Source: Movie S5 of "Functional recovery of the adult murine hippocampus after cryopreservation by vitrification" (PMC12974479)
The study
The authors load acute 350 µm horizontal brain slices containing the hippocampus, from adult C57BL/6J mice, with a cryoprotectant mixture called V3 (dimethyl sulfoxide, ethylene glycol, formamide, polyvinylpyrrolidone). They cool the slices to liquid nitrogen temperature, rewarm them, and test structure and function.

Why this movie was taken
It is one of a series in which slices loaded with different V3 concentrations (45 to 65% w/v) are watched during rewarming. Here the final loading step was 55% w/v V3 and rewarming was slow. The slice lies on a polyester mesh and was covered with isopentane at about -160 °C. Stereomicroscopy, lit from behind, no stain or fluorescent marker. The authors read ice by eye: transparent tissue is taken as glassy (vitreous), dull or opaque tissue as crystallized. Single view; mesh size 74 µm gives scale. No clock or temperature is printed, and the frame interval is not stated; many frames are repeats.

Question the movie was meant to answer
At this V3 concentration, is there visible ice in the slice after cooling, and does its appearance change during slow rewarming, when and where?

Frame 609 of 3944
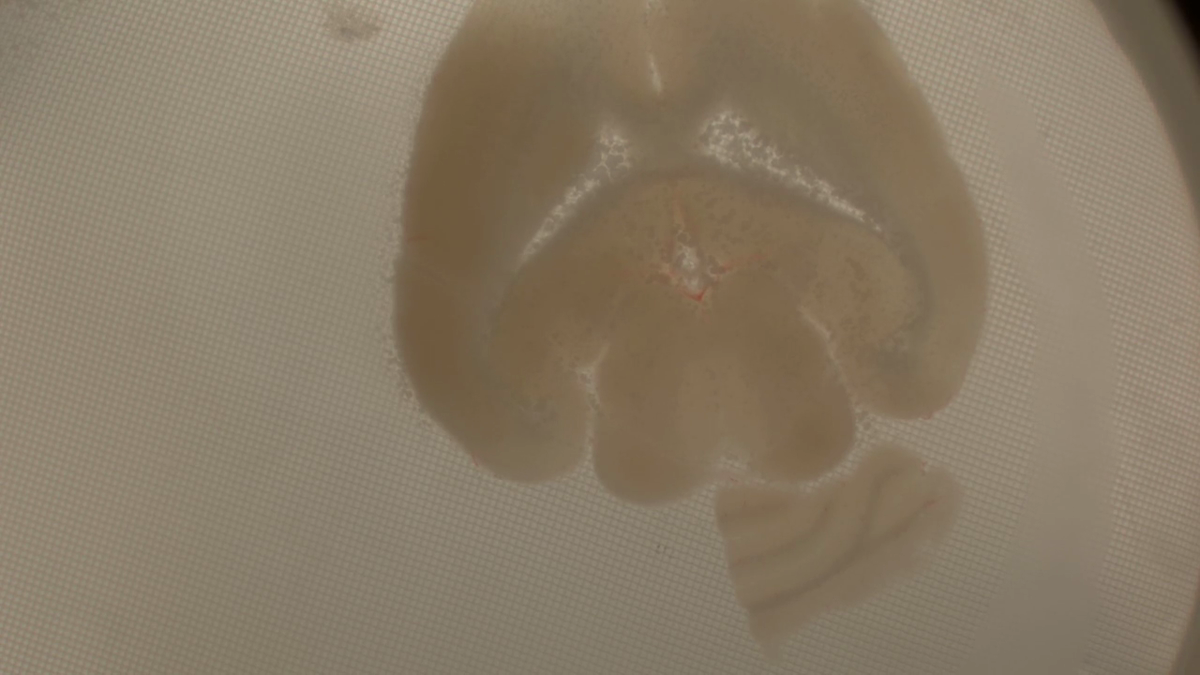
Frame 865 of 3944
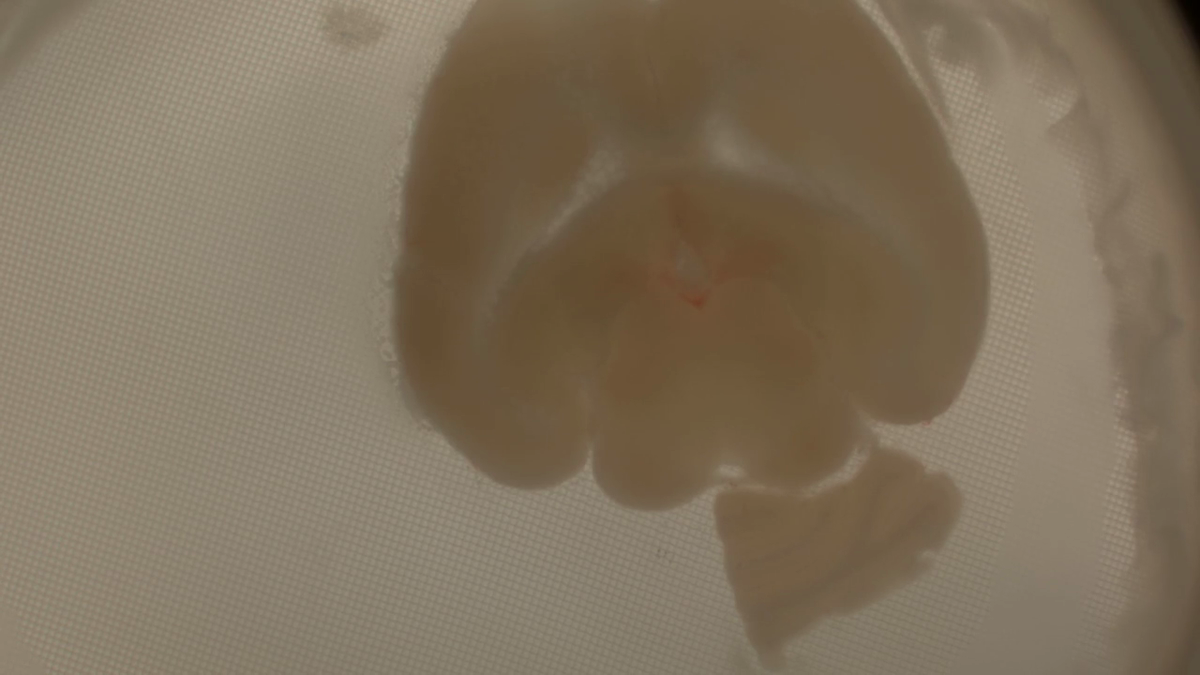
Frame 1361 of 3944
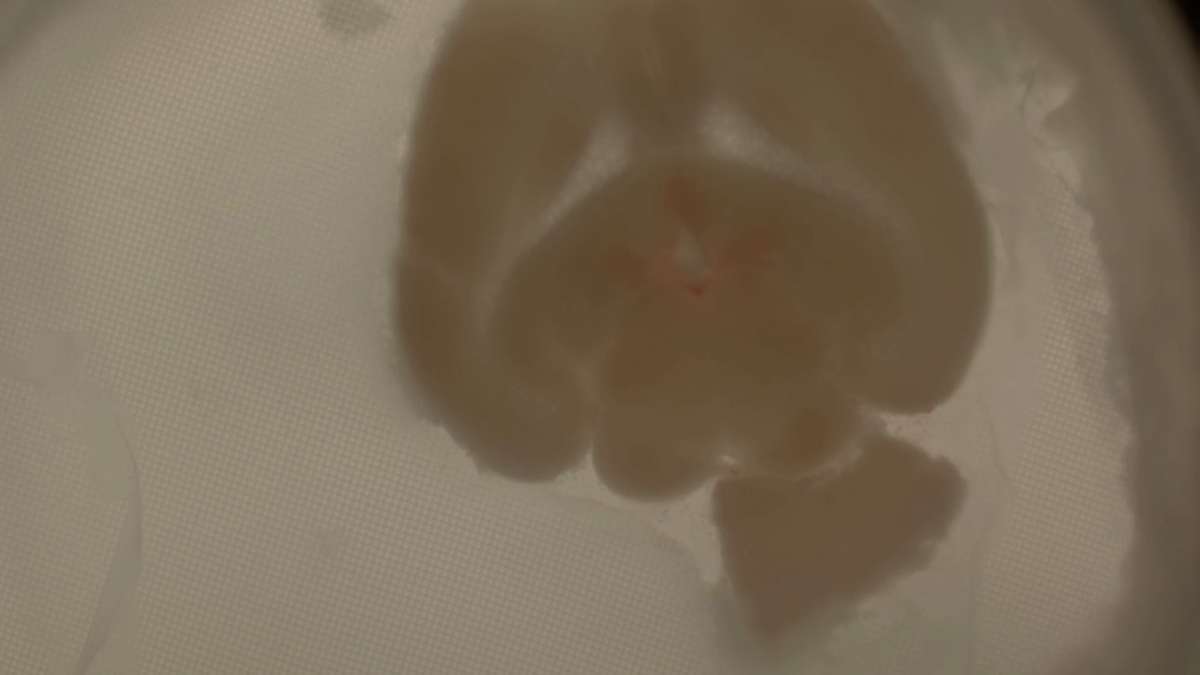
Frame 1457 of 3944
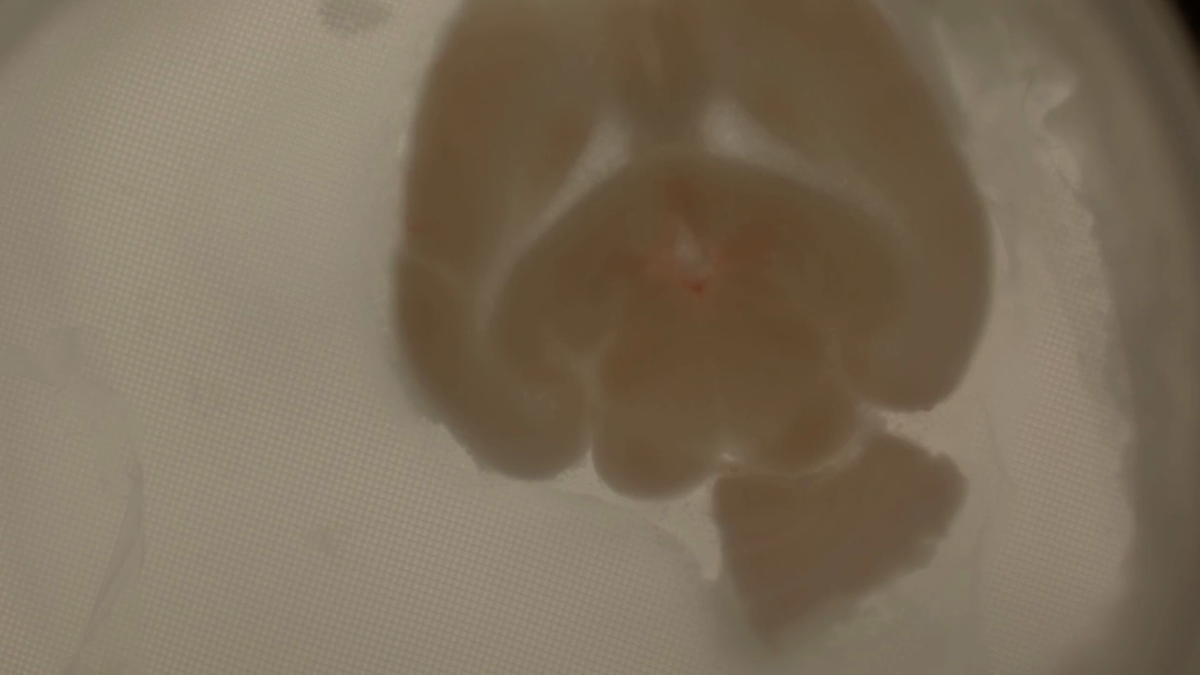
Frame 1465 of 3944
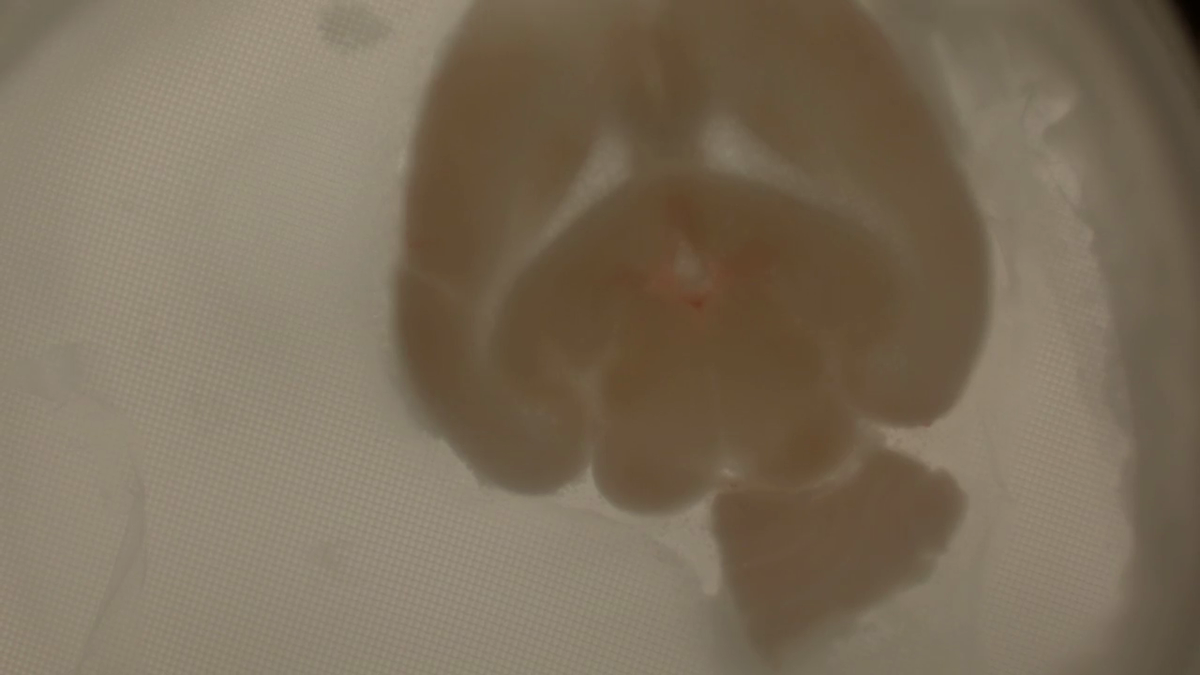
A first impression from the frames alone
White matter reverses contrast twice, and the separate cerebellar piece repeats it. Frames: tracts are darker than grey matter at the start, paler while the slice is dull, and dark again after clearing. The detached cerebellar piece does the same later: dark bands, then thin pale streaks (about 1575-2362), then dark bands from about 2812. This makes a general lighting or focus effect unlikely. Knowledge: myelin is lipid-rich and water-poor. Inference: ice scatter is weaker in white matter because of less water, finer crystals in narrow spaces, or different V3 uptake. Tract contrast could then serve as a label-free local ice indicator.

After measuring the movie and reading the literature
Some frozen white matter turns paler than grey
When a cryoprotectant-loaded mouse brain slice turns cloudy on slow rewarming, several nerve-fibre tracts that were darker than the grey matter beside them become slightly paler, and they turn dark again as the slice clears.

First, what could not be tested: no movie measures ice fraction, crystal size, V3 content or temperature, so the cause of this effect is open.

White matter normally looks dark in a backlit brain slice because myelin scatters light. In this 55% V3 slice, 5 of 7 traced tracts become paler than both neighbouring flanks while the tissue is dull. The left band beside the hippocampus goes from 5-6% darker to 8.5% paler (around frame 1570), then 9% darker after clearing. The right band follows later and more weakly (about +4%). Three bands in the detached cerebellar piece go from about -6% to about +2%, then to -8 to -11%; their pale streaks lie inside the outlines of the later dark bands. The arch and callosum (2 of 7) reverse against one flank only and may be lit from the ventricles.

Staggered timing is the best control. At frame 673 the left band has flipped while the right band and cerebellum have not, under a steady background. This argues against lamp, exposure or focus. The tracts do not brighten; they dim less than grey matter.

Across slices the support is mixed. Of 5 slices that went dull, 2 have a measured reversal: this one and the 56% slice (-3, +10, -7%). The 54% and 45% slices agree partly by eye, but a U-shaped tract stays dark at 54% and the 45% registration is unreliable. The 0% frozen slice gives no clear reversal. The partly crystallized 59% slice does not reverse, and the clear 65% slice never changes.

If the picture is transmitted light, equal added scatter should not invert contrast, so crystallization probably adds less optical loss in these tracts (inference, about 65%). Near-black forceps argue against reflected light in S6, less firmly in the main movie. Less freezable water, crystal form or solvent index changes could be the reason. Formamide clears grey matter far more than fibre tracts (PMC6393517), so part of the cycle may be grey matter losing and regaining clearing. Slow uptake by fixed human white matter (PMC13502592) predicts the opposite direction.

The source paper shows stills of this experiment (Fig. S3) but describes only loss and return of transparency. Seven searches of open papers found no report of the inversion. What is new is the reversible sign change itself, in 2 slices. It does not establish less ice in white matter, and it is a less sensitive sign of ice than simple dulling.

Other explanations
1. Index matching, or grey matter losing its clearing (40% as a contributor). For: formamide, a V3 component, more than doubles OCT imaging depth in cortex and thalamus but not in corpus callosum (PMC6393517). Against: losing that clearing explains equal brightness, not tracts ending paler. Untested here.
2. Residual top light reflected by white matter (10-15%). For: could flip the sign with no ice difference. Against: near-black forceps in S6. Less decisive in the main movie, where the darkest forceps pixels read about 23.
3. Defocus, frost film or global lighting (<5% for the sequence). Against: regions flip at different times under a steady background; vessels and the slice cut stay visible. Mesh contrast does vary (s.d. 2.2-4.1), so some haze is present.
4. Light spreading sideways from ventricles (5% for cerebellum and capsule; 40% for arch and callosum, where reversal is one-sided).
5. Unequal V3 uptake (20%). Slower uptake, as in fixed human white matter (PMC13502592), predicts more ice in white matter, the opposite direction; these 350 um slices had 2 h at target concentration (Fig. S3 legend). Higher V3 in white matter is untested.
6. Streaks are fissures, not white matter (<5%): overlay excludes it.

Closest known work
PMC12974479 (source, opened): same slice as stills and movie; treats slices as clear or opaque, without regional contrast.
PMC6393517 (opened, passages; nearest on mechanism): formamide clears grey but barely clears fibrous regions in brain slices by OCT. Same: white and grey matter respond differently to a V3 component. Differs: no freezing, no reversal.
PMC13502592 (opened, passages): fixed human brain; white matter takes up ethylene glycol more slowly and under-loaded white matter showed voids read as ice. Same: regional susceptibility. Differs: fixed, -20 C, opposite direction.
PMC10007682 (not opened; search result): freezing changes backscattered and transmitted light in porcine tissue and human skin. No tract contrast.
PMC12510258 (not opened; search result): anisotropic scattering in white matter. No freezing.
What is left as new: the reversible sign change of tract contrast while loaded brain tissue is dull, measured in 2 slices.

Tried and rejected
Cerebellar streaks as fissures: overlay put them inside white matter. Reflected room light: forceps nearly black in S6. Focus or film as the sole cause: regions reverse at different times.
Against my reading: the 0% slice does not give a clean reversal (capsule +7.2/-2.5% on its two flanks; arcs stay dark), so independence from V3 is not claimed. S1 numbers are rejected: registration jumps, and frame 3502 gives +1.4 to +2.0 for hippocampal bands that are visibly dark by then, so early S1 values (+1.4 to +3.1) may also be misplaced; S1 is used by eye only. S4 was judged by eye only. S7: 0 of 2 tracts reversed. S6 capsule was one-sided in most early dull frames (both flanks at 1681-2521). A tract-contrast 'ice indicator' is not supported: the partly crystallized 59% slice and some tracts in dull slices do not reverse.

